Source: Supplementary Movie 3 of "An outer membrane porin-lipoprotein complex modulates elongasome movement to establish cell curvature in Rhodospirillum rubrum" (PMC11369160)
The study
The authors ask how R. rubrum cells get their curved shape. They focus on PapS, an abundant cell-envelope lipoprotein with a predicted peptidoglycan-binding domain, using mutants, fluorescent fusions and several kinds of light microscopy.

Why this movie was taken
It is part of the basic description of how PapS behaves in living cells. It shows a representative FRAP (fluorescence recovery after photobleaching) experiment on one cell of strain JR56, growing exponentially before transfer to a 1% agarose nutrient pad. PapS fused to mCherry (PapS-mCh) replaces the normal PapS protein; magenta is taken to be the PapS-mCh signal. Part of the signal was bleached with a 561 nm laser at t = 0. The first frame carries no clock and appears to be from before the bleach. Images were then taken every 10 s for 15 min (the last frame is labelled 15:00 min). Single panel, fluorescence only. Scale bar 3 µm.

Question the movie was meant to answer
Does the PapS-mCh signal in the bleached region change over the 15 min after bleaching, and if so, how?

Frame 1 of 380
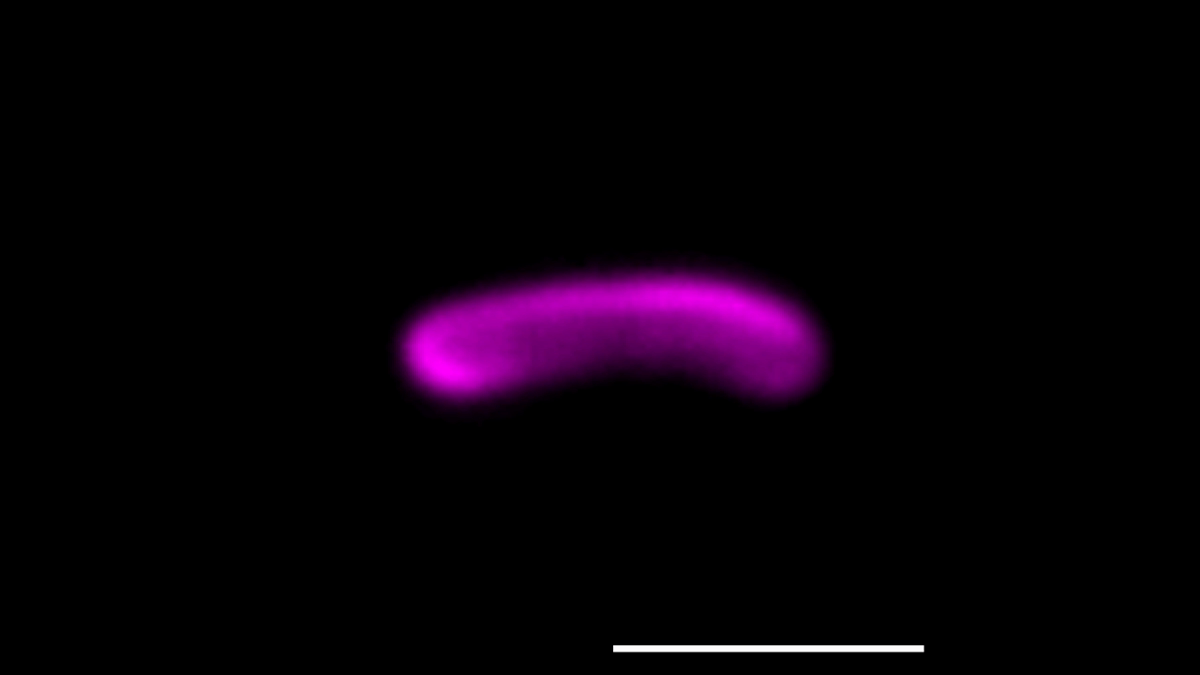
This is one living *Rhodospirillum rubrum* cell, a Gram-negative bacterium whose peptidoglycan wall lies in the periplasm between the inner and outer membranes and holds the cell's shape. PapS is a lipoprotein, so a lipid anchors it in a membrane, probably the outer one, while its predicted peptidoglycan-binding domain could tie it to the wall. PapS-mCh replaces normal PapS here, so the signal reports where the cell's PapS lies.

Before bleaching, the cell is a curved rod about 4 µm long, and PapS is unevenly distributed. It is concentrated along the outer, convex flank and around one pole, where the strongest signal reaches toward the inner side. The concave flank is much poorer in PapS. In a spiral species, this band could be part of a helical path seen in projection, but one view cannot show that.

A freely diffusing envelope protein should spread out, so something must maintain this asymmetry, perhaps wall binding or self-assembly. Bleaching will test this by destroying mCherry fluorescence locally without removing PapS. If intact PapS-mCh moves in from neighbouring envelope, the signal will return there as the rest of the cell dims. If PapS is held in place, the gap will persist, apart from slow addition of newly made, matured protein.

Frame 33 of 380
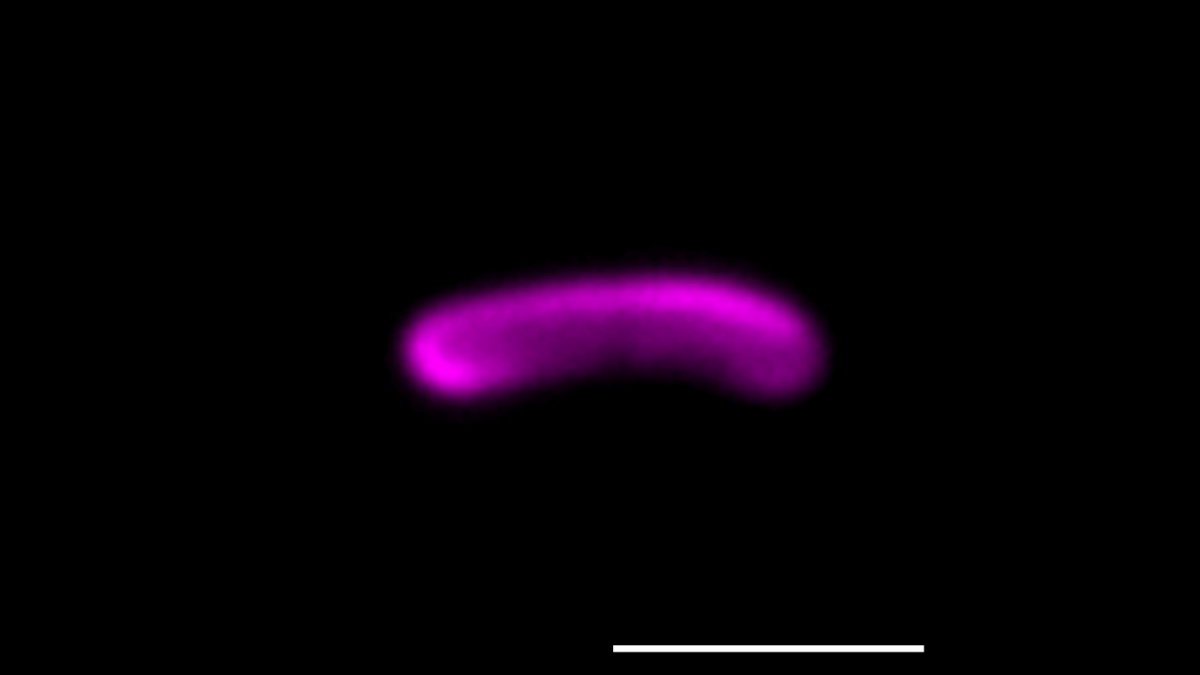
PapS keeps the same uneven distribution over this interval: the band along the convex flank, the dense patch at one pole and the poorer concave flank all stay in place, with only flicker-sized differences in brightness. No bleached gap has appeared and there is still no clock, so these are most likely repeated pre-bleach images. The cell does not visibly grow or bend.

The stable pattern gives a baseline, and imaging alone causes no obvious loss of mCherry fluorescence so far. It does not yet show that individual PapS molecules are fixed. A static scaffold would look like this, but so would a steady state in which molecules constantly exchange between equally bright stretches of envelope, and the real time covered here is unknown. Only marking one group of molecules by bleaching can separate these possibilities.

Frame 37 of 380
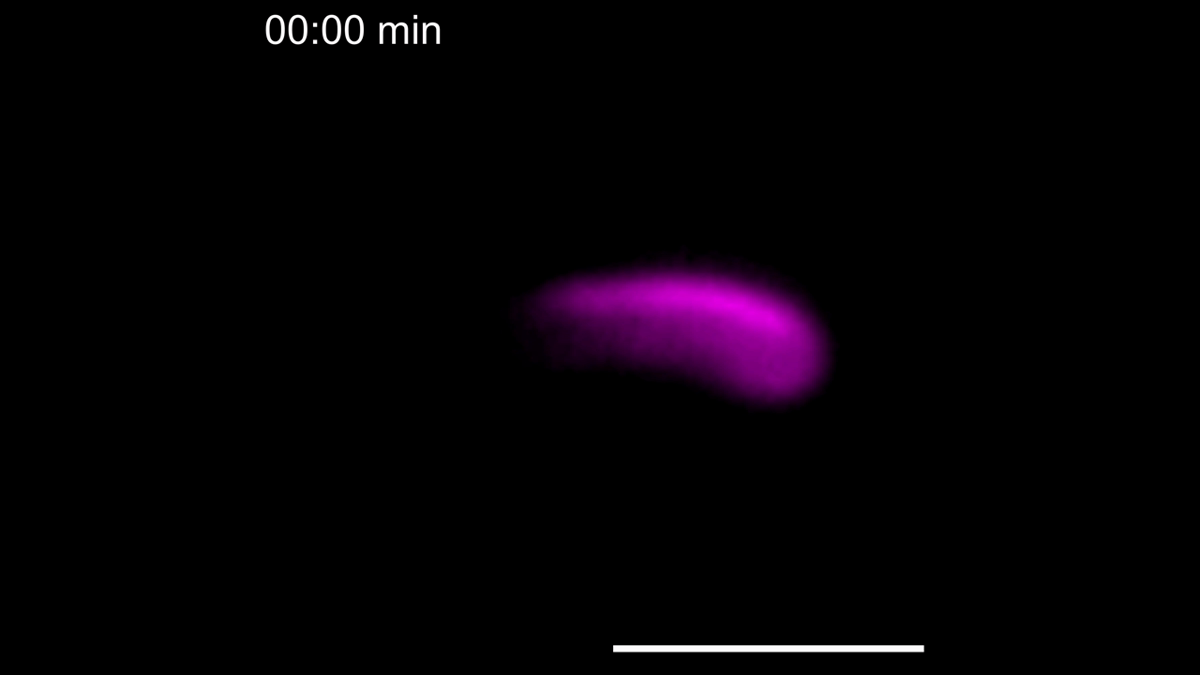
The laser has destroyed mCherry fluorescence at the PapS-rich pole, so PapS there has gone dark at 00:00. The protein and that end of the cell are presumably still present. Roughly the terminal 30% of the cell length is now almost signal-free, including the bright polar patch, while PapS toward the opposite pole keeps its strong convex band.

PapS dims gradually along the band over about 1.5 µm next to the bleached end. This slope probably reflects the blurred edge of the laser spot, although some exchange during bleaching would look similar. The far half has not dimmed to match the bleached end, which argues against very fast mixing through the whole envelope. The inner side of the unbleached pole looks slightly brighter than before; a small tilt or focus change could explain this, so it is not evidence of PapS relocating. This image sets the starting boundary: moving PapS should flatten it and refill the dark pole.

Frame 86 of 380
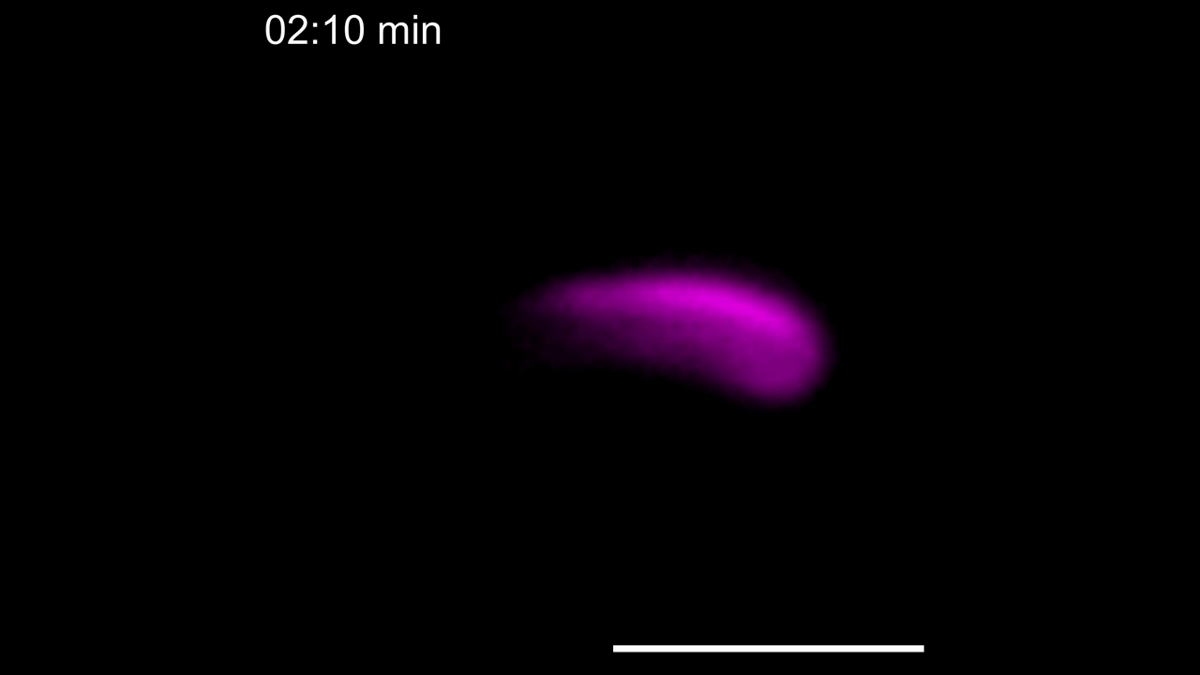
Most PapS stays where it was during the first 130 s. The bleached pole remains dark and the PapS-rich half keeps its brightness, so no bulk flow is filling the gap. The slope beside the gap is not quite fixed, however: the convex band there has dimmed by roughly 6%, while the faint foot of the slope has barely gained. A small mobile fraction could be leaving this stretch, or the cell could be rolling or shifting focus slightly.

The nearly empty foot and pole limit spreading of the bulk protein to a diffusion coefficient below roughly 0.0003 µm²/s. In *E. coli*, a lipid-anchored mCherry in the outer membrane moves at about 0.02 µm²/s, and the wall-binding lipoprotein Pal at about 0.004 µm²/s over short times [PMC7066135]. A lipid anchor alone would therefore probably not hold PapS so still. Binding to peptidoglycan, self-assembly or crowding in the outer membrane could, but this movie cannot separate them. Newly matured PapS-mCh should add little in two minutes of slow growth.

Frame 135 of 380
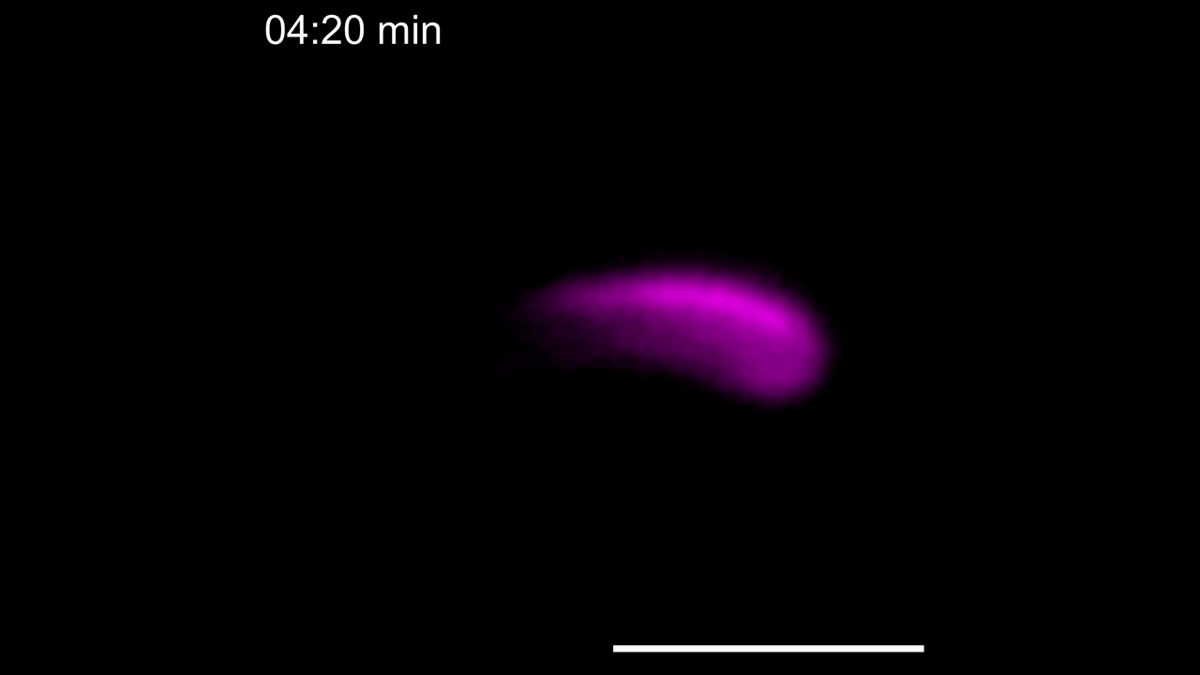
PapS still shows no large-scale exchange between the bleached and unbleached envelope at 04:20. The pole stays dark and the bright half holds its signal. The convex band beside the gap continues to lose brightness, now down by about 9%, and it is losing it more slowly than at first. A small, faster-moving fraction that soon runs out would behave this way, though a slight roll or focus change remains possible. For the bulk of PapS, spreading along the cell must be slower than roughly 0.0002 µm²/s, or the foot of the slope would have filled visibly.

The weaker PapS signal outside the convex band also stays graded, bright at the unbleached pole and fading toward the gap. PapS there therefore seems to be held too, so confinement may not depend on belonging to the dense band. Some of this weaker signal could be blur from the band, however. The cell does not visibly elongate, so wall growth has not yet stretched or shifted the pattern.

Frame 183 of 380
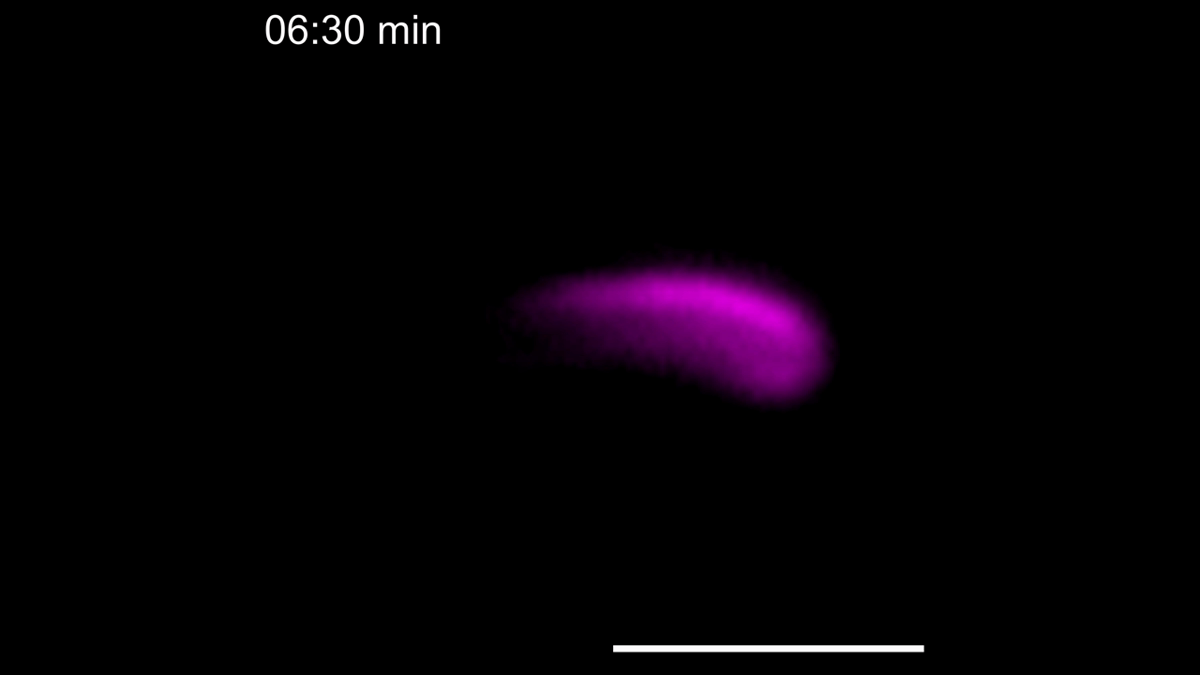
Most PapS remains in place at 06:30. The bleached pole has not refilled and the unbleached half shows no steady loss to match a flow into the gap. The convex band beside the gap has now dimmed by about 12%, whereas the concave flank at the same level has changed less, so whatever is leaving or shifting belongs mainly to the band. The faint foot of the slope is slightly stronger on average than just after the bleach, but growing image grain can produce the same effect. PapS lost from the band's edge has not accumulated visibly in front of it; if it spread thinly over the whole pole, it could lie below the black level of these images.

The lack of visible growth does not mean the cell is inactive. *R. rubrum* typically takes hours to double, so elongation so far would probably be about 0.1 µm or less. New wall and newly made PapS-mCh could both be added too slowly to show yet.

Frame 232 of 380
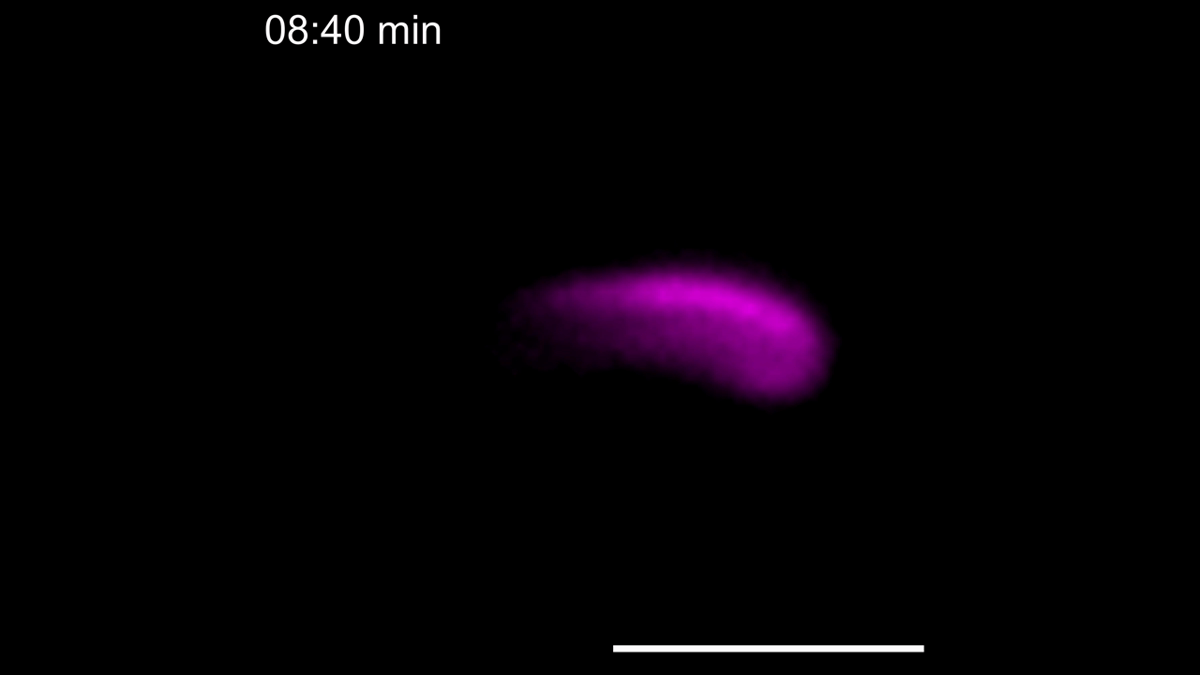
PapS still does not refill the bleached pole by 08:40, so bulk spreading along the cell would now have to be slower than about 0.0001 µm²/s. The convex band beside the gap stands about 14% below its level just after the bleach, but most of that loss came in the first few minutes. Even the band's crest farther away is about 5% weaker. A small change in focus or roll could dim the whole band a little, but the greater loss beside the gap fits limited local exchange better.

This bleach tests exchange along the long axis better than exchange around the girth. In the unbleached half, PapS could trade places between the band and the concave flank without altering the image, because both sides are still fluorescent. However, free movement around the girth with none along the length would need a special barrier, so local anchoring to the wall or into an assembly is probably the simpler explanation. The steady brightness of the unbleached half is weaker evidence if the images were corrected for fading, but the contrast with the dark pole would still stand.

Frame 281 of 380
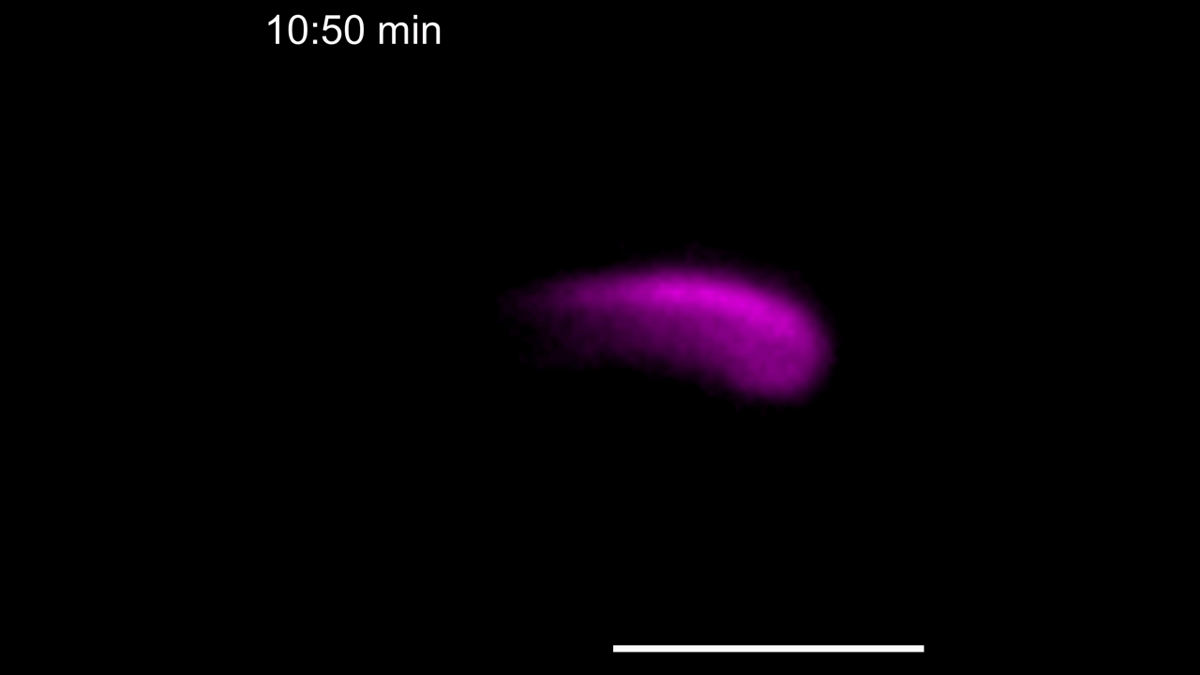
Most PapS still lies where it was when the laser fired, now 10:50 after bleaching. The dark pole has not refilled. The convex band beside the gap is about 15% dimmer than at the start, and its decline has nearly levelled off, which suggests that only a minor part of PapS is free to move, if this is movement at all.

This length of time also says something about binding. If PapS let go of its partner every minute or so and then travelled freely in its membrane before rebinding, mixing should have begun to fill the gap. Most PapS therefore either stays bound for longer than about ten minutes or is recaptured close to where it detached, probably because binding sites are dense. The *E. coli* wall-binding lipoprotein Pal recovers about 60% of its bleached signal in 10 min [PMC7066135], so PapS appears to be held more tightly.

mCherry made before and after the bleach should be maturing throughout. If the cell doubles in a few hours, though, this would add only a few percent of the total, too little to see here. The dark pole therefore does not show that synthesis has stopped.

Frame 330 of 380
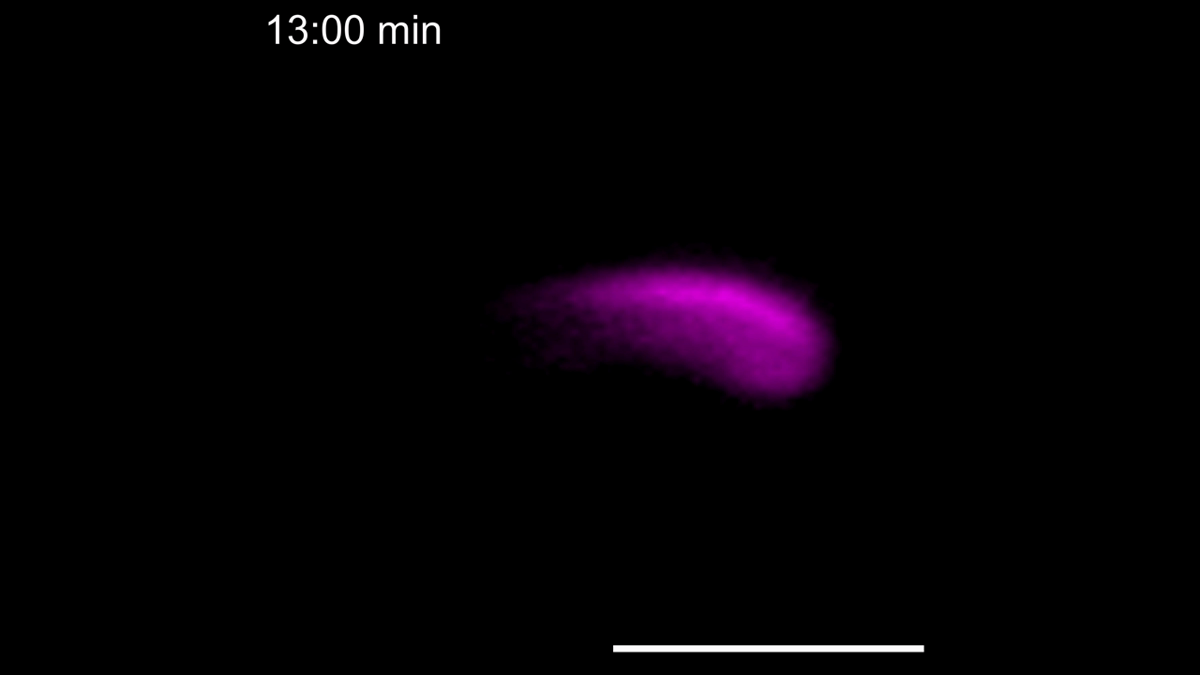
Most PapS remains fixed 13:00 after bleaching, and the pole has not refilled. The faint fringe of the gap flickers from image to image, but averaged over a minute it now lies about 0.1 µm nearer the pole than just after the bleach, and the convex band behind it is nearly 20% dimmer. Both changes go in the direction expected of slight local spreading. The fringe gains far less than the band has lost, however, so this is not a simple transfer, and growing grain may account for part of the fringe.

One alternative is that the laser itself locked PapS in place, since intense light can crosslink proteins through reactive oxygen. That could have made the bleached envelope harder to enter, but it cannot explain the uneven pattern already present before the bleach. Together, the two observations favour most PapS being normally held in place. An asymmetry this lasting could give the growing wall a stable cue or restraint along one flank, though this movie does not test whether PapS causes curvature.

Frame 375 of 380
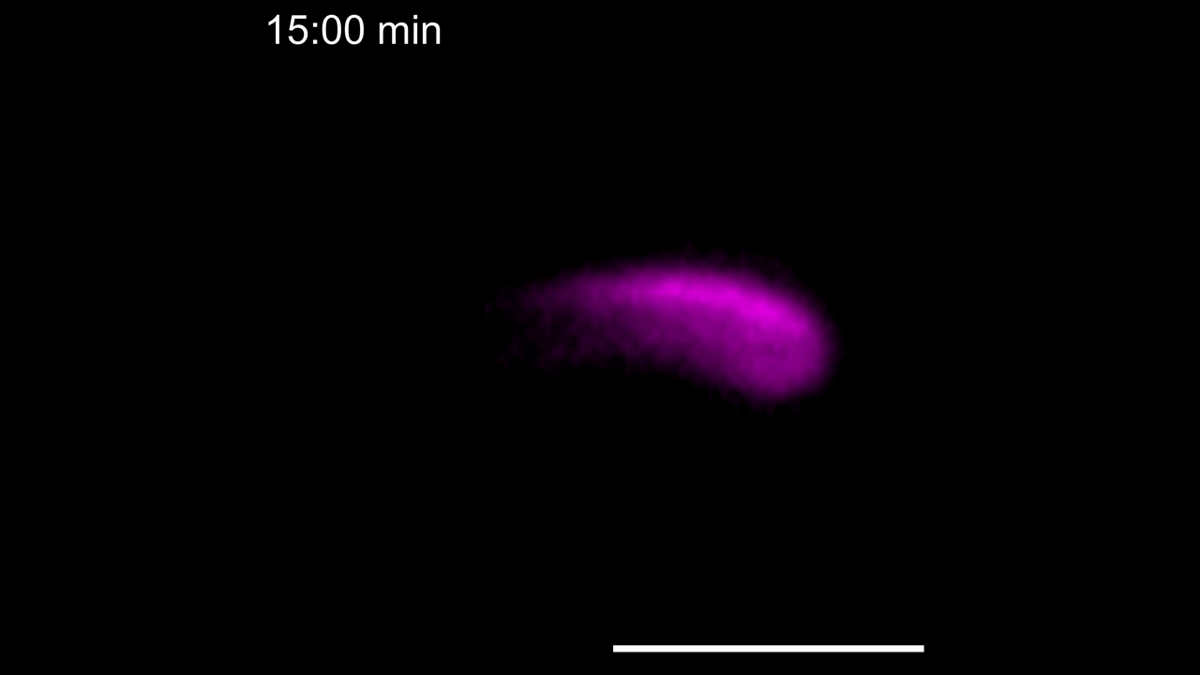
Most PapS stays in place to the end of the recording: the pole itself has recovered by well under 1% of its former displayed signal after 15 min. The pattern is not perfectly frozen. The convex band beside the gap has lost about 19%, against about 5% at the band's crest, and the fringe has crept about 0.1 µm toward the pole. Bulk spreading along the cell must still be slower than about 0.0001 µm²/s. A small mobile fraction could explain the loss beside the gap if it spread too thinly over the pole to show; a slight roll or focus shift is the main alternative, and this is only one cell.

If PapS is this nearly immobile, exchange between existing molecules cannot readily maintain its pattern as the cell grows. New PapS would probably have to be delivered or captured where PapS already lies, while older molecules are carried along with the expanding envelope. That is a guess, because growth is too slow to see here. Bleaching PapS that cannot bind peptidoglycan would test what holds it. The answer is not obvious, because OmpA in *E. coli* stays immobile even without its wall-binding domain [PMC3637615].

